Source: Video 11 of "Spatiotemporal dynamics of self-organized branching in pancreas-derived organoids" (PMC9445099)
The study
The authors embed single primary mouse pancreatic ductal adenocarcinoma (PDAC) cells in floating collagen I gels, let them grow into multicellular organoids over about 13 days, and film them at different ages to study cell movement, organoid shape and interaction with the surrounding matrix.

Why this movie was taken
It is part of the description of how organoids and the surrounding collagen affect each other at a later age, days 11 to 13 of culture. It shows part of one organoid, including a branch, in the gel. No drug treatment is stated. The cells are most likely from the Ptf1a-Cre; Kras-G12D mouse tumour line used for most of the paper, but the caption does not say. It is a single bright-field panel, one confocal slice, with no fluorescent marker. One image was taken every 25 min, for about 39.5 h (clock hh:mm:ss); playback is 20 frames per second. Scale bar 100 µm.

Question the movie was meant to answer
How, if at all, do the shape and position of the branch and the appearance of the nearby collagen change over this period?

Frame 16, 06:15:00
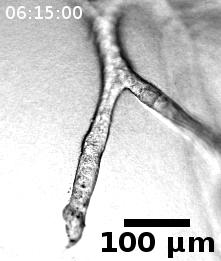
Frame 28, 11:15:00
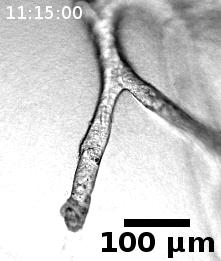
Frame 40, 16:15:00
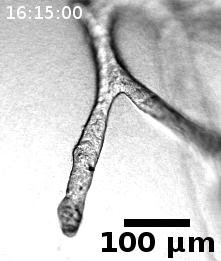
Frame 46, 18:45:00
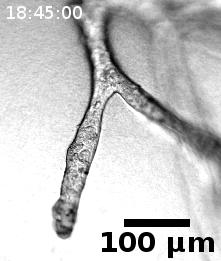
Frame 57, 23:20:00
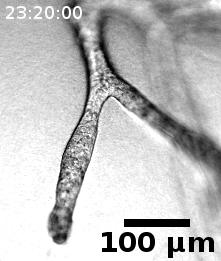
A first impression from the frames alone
Fine parallel striations run along the other arm and fan into the gel. Seen: the close-ups show a set of thin, closely spaced lines along the gel-side flank. They run slightly oblique to the arm, and farther out similar streaks peel away into the gel. They are faint by about frame 14, clearer from about frame 30, and remain to the end. The notes never mention them. Known: contractile epithelia can align collagen into bundles beside a branch. Inference: this may be a second site of matrix alignment, along the side of an arm and not only ahead of a tip, perhaps tethering this arm to tissue outside the field. The main alternative is diffraction fringes beside a defocused edge under coherent transmitted light. The streaks that leave the edge fit fringes less well.

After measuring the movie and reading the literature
Faint lines beside one branch, cause unproven
Two to four faint lines really do run along one side of one arm of this tumour organoid from the start of the film; they may be the packed collagen layer such branches are already known to have, but an optical edge effect cannot be ruled out from this film.

The test that would settle this, a focus sweep or a collagen image of the same flank, does not exist for this movie, and one substitute went partly against the collagen reading. Along the tilted arm the gap between neighbouring lines widens toward the defocused end in 3 of 4 frames measured, as optical fringes would.

What is seen: the second arm of this pancreatic tumour organoid tilts out of focus to the right. On its lower-left flank, facing the gel between the arms, two to four thin ridges run nearly parallel to the surface, mostly 5-9 µm apart. In 14 of 15 chosen points their orientation coherence is 0.64-0.91. A matched null of 24 selected gel maxima has a 95th percentile of 0.61, though one reaches 0.91. Two patches were followed over 18 and 36 frames. Seven of 15 points are 12-23 degrees steeper than the coarse edge; five are within 5 degrees.

The first reader's account needs correction. The lines are clear by frames 2 and 9, so their formation was not filmed. The main set faces the fork. The distant fan borders a dark, out-of-focus structure present from frame 2 and may be that structure's outline.

What is inferred: a collagen layer packed around the branch, perhaps with surface creases, is the leading reading, at about even odds. The defocused stem has no stripes in 3 of 3 frames, and a crude fringe estimate fits the spacing poorly. In Videos 14 and 15 the sheath of two other branches looks more axial than distant gel in 6 of 6 views, but masking and saturation bias that measure. Against it, 0 of 2 comparable bright-field movies show such lines. Moving with the arm fits every rival.

If it is collagen, it is largely expected. The paper reports collagen on branch sides and a cage that survives Triton treatment, shown in Figs 3b and S1d,e and Videos 14 and 15; Fig. 5d marks dense collagen in bright field. The mammary study describes a cage up to 12 µm thick, visible in bright field, but weaker alignment beside branches than at tips, which speaks against an equivalent second alignment site.

The source text does not mention these lines. What remains new is small: discrete lines on one flank of one arm, of unproven identity. Tethering is untested.

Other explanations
1. Diffraction/defocus fringes at the tilted edge (about 30%). For: place, near-parallel course, splay and widening gap with defocus in 3 of 4 frames. The finding's own refuter, spacing that changes with focus, is therefore partly met, though only indirectly along a tilt. Against: a rough straight-edge estimate needs about 100-150 µm of defocus for 4.8-6.7 µm spacing and predicts narrower outer gaps, whereas the gap to the outermost ridge is wider; the defocused stem shows no stripes. The estimate ignores phase objects, aperture and partial coherence.
2. Overlapping outlines of a folded arm surface or out-of-focus branches (about 20% alone; my preferred reading of the far fan). For: a dark structure leaves the arm there from f2. Against: does not simply give several fine, roughly even lines on the near flank.
3. Noise or compression: very unlikely for the whole set, since patches track over 18 and 36 frames, although a selected gel point can reach the same coherence (0.91).

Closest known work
PMC8115695 (nearest; opened at relevant passages): human mammary organoids in floating collagen. Same: a continuous collagen cage along the branch, up to 12 µm thick, visible in bright field in Triton-treated organoids. Differs: alignment alongside branches was lower than at tips, and discrete lines on a living branch are not described there in what I read.
PMC9445099 (source, opened in parts): same organoids; side accumulation and plastic cage. Differs: lines in Video 11 not mentioned.
PMC8550756 (passages opened): mammary aggregates; collagen bundles polarised with elongating regions.
PMC5206731 (search entry only): alignment around lung cancer spheroids.
What is left as new: only discrete, live-visible longitudinal lines on one flank, in 1 arm, with collagen identity unproven.

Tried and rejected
Exhaustive oriented scan timed out. Shear search on straightened arm was dominated by the main edge. Stem peak counts picked up cell texture and some automatic stem points missed the edge. The unselected gel null was too easy and was replaced by a selected one. The argument that obliqueness excludes fringes was rejected, as tilt makes fringes splay. Onset at frame 14 and fork-averted placement were rejected. The fringe literature search returned nothing relevant.

